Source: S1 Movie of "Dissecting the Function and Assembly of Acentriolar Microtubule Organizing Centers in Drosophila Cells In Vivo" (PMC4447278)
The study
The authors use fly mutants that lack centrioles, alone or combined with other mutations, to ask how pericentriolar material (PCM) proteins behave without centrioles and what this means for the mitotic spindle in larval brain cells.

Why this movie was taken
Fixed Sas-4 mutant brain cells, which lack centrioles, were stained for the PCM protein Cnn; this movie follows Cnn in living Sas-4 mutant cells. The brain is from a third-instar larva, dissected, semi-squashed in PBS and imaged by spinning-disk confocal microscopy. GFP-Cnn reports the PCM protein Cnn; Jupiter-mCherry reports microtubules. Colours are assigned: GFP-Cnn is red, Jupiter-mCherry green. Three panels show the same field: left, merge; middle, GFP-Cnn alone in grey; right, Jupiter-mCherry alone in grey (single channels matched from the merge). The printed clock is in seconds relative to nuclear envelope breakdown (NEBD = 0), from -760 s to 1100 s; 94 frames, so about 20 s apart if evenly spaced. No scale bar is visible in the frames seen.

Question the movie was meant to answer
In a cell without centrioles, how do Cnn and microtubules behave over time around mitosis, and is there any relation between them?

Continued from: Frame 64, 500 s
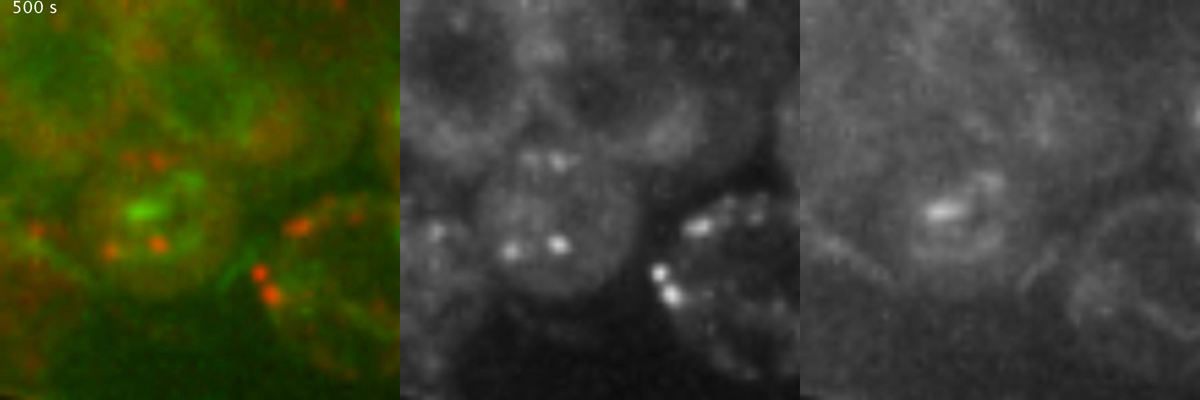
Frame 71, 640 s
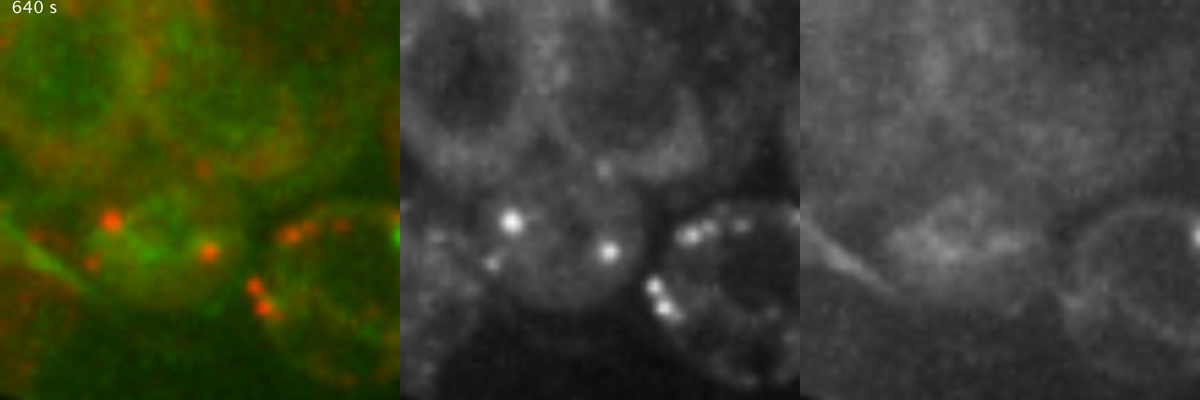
The central cell now opens its bundle into a broad, spindle-like array, and Cnn marks both ends while that array is forming. Jupiter's short bundle spreads into several strands by 520 s and, from 600 s, becomes a weaker, spindle-shaped band around a Cnn-poor area, probably chromosomes. The brighter lower Cnn focus moves outward by 520 s to the far end of a strand, with local Jupiter beside it at 540 to 560 s. On the other side, the diffuse Cnn at the bundle's outer end sharpens into a focus at its tip by 560 to 580 s. Cnn and pole-like ends therefore appear together, so the order cannot tell microtubules seeded at Cnn from Cnn carried poleward by dynein. Chromatin- and augmin-driven assembly probably supplies the middle of the array.

The Cnn pair at the upper border gives way to one bright focus at 520 s, which travels down toward the same side as the bundle-tip focus. Three foci line that side at 580 s and two at 600 s. The upper two are replaced by one between them that is hardly brighter than either, so one may have left focus rather than fused.

No focus has a full Jupiter aster and the left side still carries several, so the poles are loosely organised. Anaphase has not begun visibly.

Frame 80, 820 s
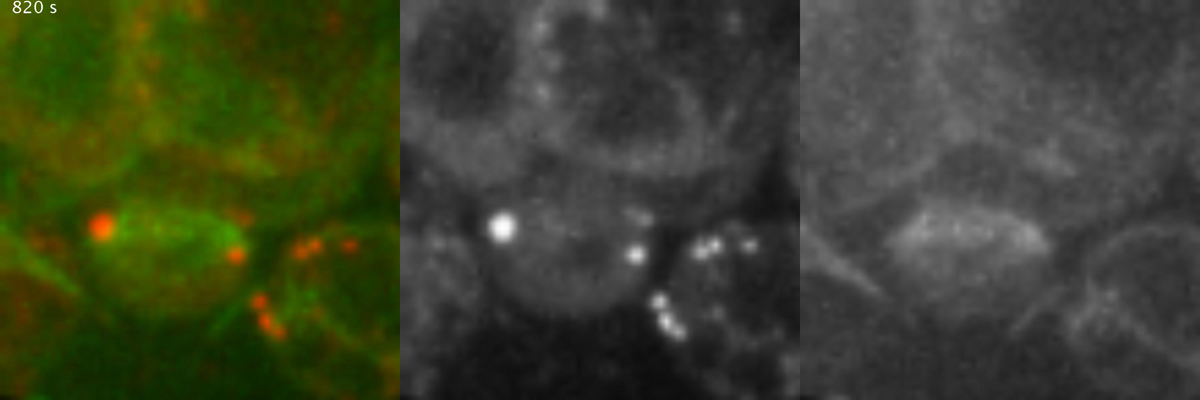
The central cell has consolidated a bipolar spindle, with a Cnn body near each pole. Jupiter is patchy at 680 s, resolves into parallel strands from 700 s, and forms a continuous, tapered spindle by 820 s. Chromatin- and augmin-driven microtubules and any made at Cnn are probably being bundled by motors into a metaphase-like array.

The two ends behave differently. The right Cnn focus stays in view with steady brightness beside an end that is already tapered. On the left, the bright focus gives way to a diffuse patch by 680 s, probably by leaving the plane, and returns at 720 s above two weaker foci. That end of the spindle is broad and blunt while several foci line it. At 800 s a single, brighter focus remains, and by 820 s the end has tapered. Cnn clustering and pole focusing thus go together here, as expected if dynein gathers minus ends and Cnn in one process, or if one compact Cnn body helps hold the pole, although the weaker foci could have left focus. A weaker Cnn patch appears near the right pole at 800 to 820 s.

Neither focus has a clear aster. The Cnn foci lie farther apart than before, but with no visible chromosome separation or spindle midzone, this does not establish anaphase.

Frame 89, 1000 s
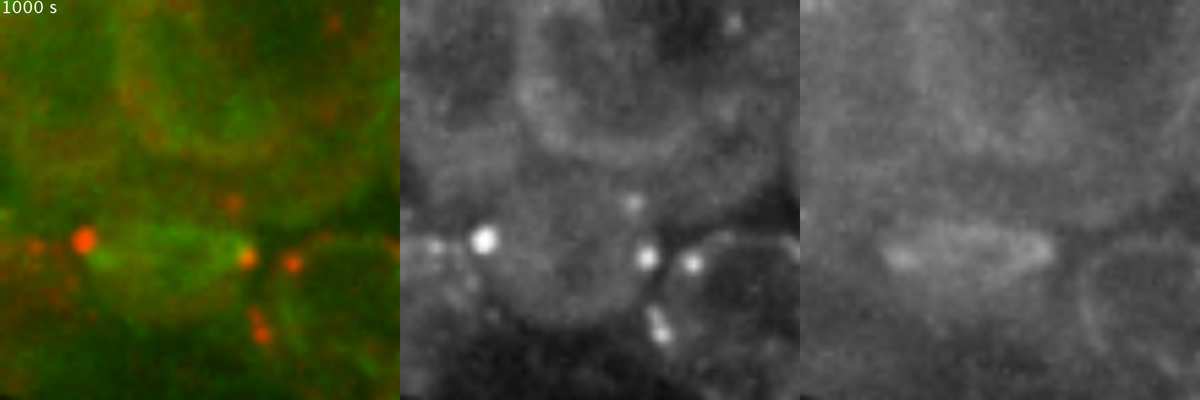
The central cell keeps one compact Cnn body at each spindle end while smaller Cnn clusters approach and leave. At the right pole, the weaker patch condenses into a second focus by 840 s and all but touches the polar focus at 880 s. The two are apart again at 900 s, and from 920 s only a fainter focus toward the upper border remains, probably the same cluster. The polar focus gains no lasting brightness, so the meeting did not end in fusion. A small focus also sits beside the large left body from 940 to 980 s and is out of view by 1000 s, without making that body brighter. Minus-end-directed transport may bring clusters near a pole, but capture is not automatic, or these clusters pass at another depth.

Jupiter narrows from an arched band into a slimmer, tapered spindle. From 920 s both ends are brighter than the middle, and at 920 to 960 s the right end is the brighter one. The right Cnn focus overlaps this signal, while the larger left one sits just outside it by 1000 s. Cnn amount therefore doesn't predict local microtubule density; it may cohere at poles focused mainly by motors.

The Cnn foci drift about a fifth farther apart while the microtubule spindle lengthens by less than a tenth, so this looks more like Cnn moving out onto the poles than anaphase. About 17 minutes after NEBD, no midzone or furrow is visible, consistent with prolonged mitosis.

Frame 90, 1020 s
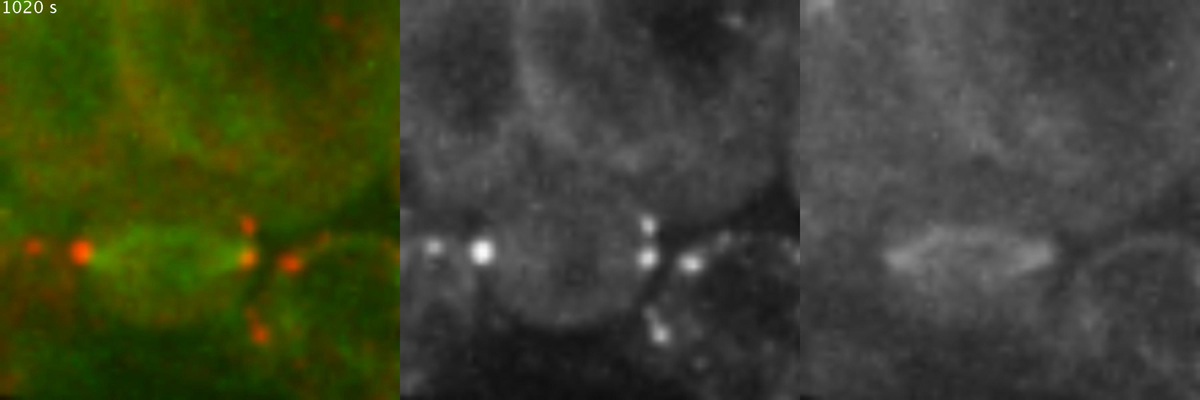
The central cell is bringing Cnn into closer register with its spindle poles, while the spindle itself stays the same length. The large left Cnn focus, just off the spindle end at 1000 s, now sits on the pole axis and touches the Jupiter tip. The right focus stays on its own tip. The fainter focus near the upper border brightens and moves down beside the right pole within 20 s, much as a second cluster sat beside this pole at 840 to 900 s without joining it. Repeated visits suggest a weak or reversible pull, perhaps dynein along microtubules too sparse to see, although a small tilt or focus change could also shift and brighten it. It has no clear Jupiter focus of its own.

Jupiter now shows both tapered ends and the arched upper strand more clearly. A darker, Cnn-poor strip near mid-spindle may be aligned chromosomes, but they are unlabelled. The main foci are no farther apart, and there is no midzone or furrow, so the cell still looks metaphase-like.

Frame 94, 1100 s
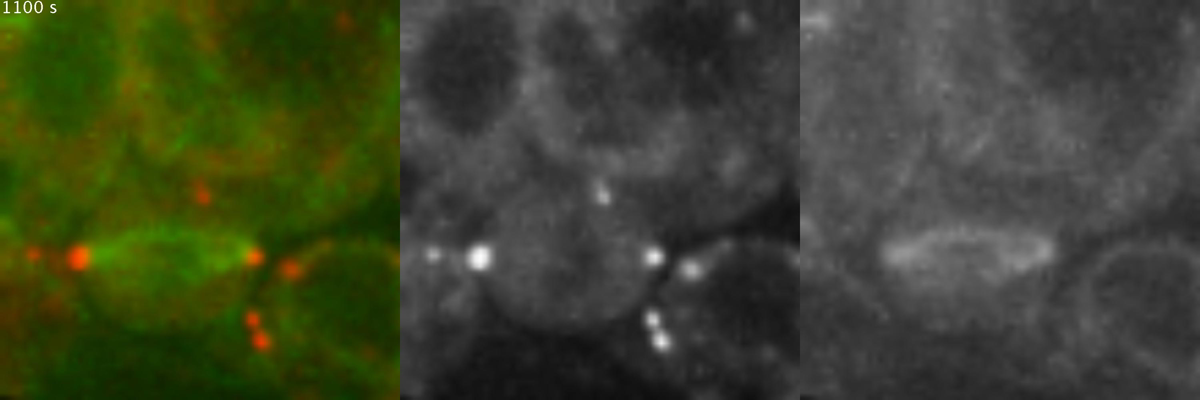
The central cell is holding a bipolar, metaphase-like spindle with one Cnn body stably seated at each pole, while a loose Cnn cluster still wanders. Both polar foci stay compact, and the distance between them grows by only about 5% through 1100 s. Jupiter keeps its two tapered ends and arched upper strand. The Cnn-poor strip, probably chromosomes, persists at mid-spindle with no midzone or furrow, so the movie ends before visible anaphase.

The stray focus leaves the right pole by 1040 s and travels along the upper border, dimming, then looks elongated near the cell's middle at 1100 s. It may follow cortical or astral microtubules too sparse to see, or drift in the cortex, and it still gathers no Jupiter.

Across the movie, Cnn assembled without centrioles and one assembly sat at a microtubule focus from prophase into prometaphase. The final spindle did not simply grow from that assembly, but Cnn bodies lay at both of its ends from the time it opened into a broad array. Whether they helped make those poles or were carried there is not settled by this movie.

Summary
Without centrioles, this cell still assembled Cnn, gathered microtubules at it, and later built a bipolar spindle with Cnn at both ends. From -740 to -580 s, Cnn foci appeared briefly beside the nucleus without Jupiter. A lasting assembly appeared at -540 s and gathered microtubules from -420 s, perhaps as mitotic kinases rose. The assembly broke into a chain along the nucleus by -180 s and drew together again by -40 s.

After NEBD (0 s), microtubules fanned inward from this one assembly, most clearly at 120 to 340 s, with no opposite pole visible. From 260 to 500 s, Cnn divided into separate foci while the brightest microtubules drew into a short bundle near the cell's middle, with only diffuse Cnn at its outer end. That bundle opened into a spindle-like array by 600 to 640 s, and Cnn foci marked both its ends from about 540 to 580 s. One spindle end stayed blunt while several foci lined it, and it tapered as a single brighter Cnn body replaced them by 820 s. Each pole kept one main body to 1100 s, while a smaller cluster repeatedly neared the right pole without joining it. Anaphase was not seen.

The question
The movie answers this partly. Cnn assembles without centrioles, and its relation to microtubules changes with time. Cnn precedes Jupiter at the first focus by about 120 s, and both occupy one pole-like site around NEBD (-40 to 340 s). The sharp Cnn foci and the brightest microtubules then come partly apart (420 to 500 s). Cnn and the two array ends appear together from 540 s, and Cnn clustering coincides with pole focusing at 800 to 820 s. Small foci often lack Jupiter, so Cnn alone does not guarantee a microtubule focus, and some microtubule patches show no Cnn.

The order suggests early nucleation or capture by Cnn, followed by a spindle whose poles and Cnn are gathered together. The movie cannot say how much Cnn contributes to that spindle. In the same study's movie of an asl mutant neuroblast lacking such assemblies, a bipolar spindle forms within about five minutes, so they are not essential. Cause remains unproven: this is one cell, without perturbation, and foci leave the optical plane.

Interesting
1. The Cnn scaffold repeatedly splits and regathers (-240 to -40 s, 260 to 500 s). Without a centriole, cohesion may yield to microtubule pulling. I am fairly confident of the remodelling, less of its cause. Full-volume imaging with colchicine or dynein depletion would test this, and photobleaching would measure Cnn exchange.

2. The lasting assembly gains Jupiter about 120 s after appearing, while most smaller foci gain none. Nucleation may require enough Cnn or mitotic activation. Confidence is moderate for the delay and low for a threshold, since phosphorylated Cnn was not detected in Sas-4 mutant brain extracts (PMC3988887). Imaging γ-tubulin with Cnn, with Polo or Aurora A inhibited, and watching regrowth after cooling would separate these ideas from capture.

3. The cell remains in mitosis for over 18 minutes, with unequal Cnn at its two poles; wild-type neuroblasts exit about 6 to 7 minutes after NEBD (PMC4660220), though this cell's type is not marked. It needs over 10 minutes to become bipolar, longer than the cells in the study's two other movies, perhaps because its microtubules stayed gathered at one side. Slow bipolarity may prolong checkpoint signalling, and unequal Cnn may reflect the first assembly's history. The delay is likely; its link to the one-sided start and the inheritance are guesses. Labelled chromosomes and Mad2, more cells and photoconverted Cnn would test them.

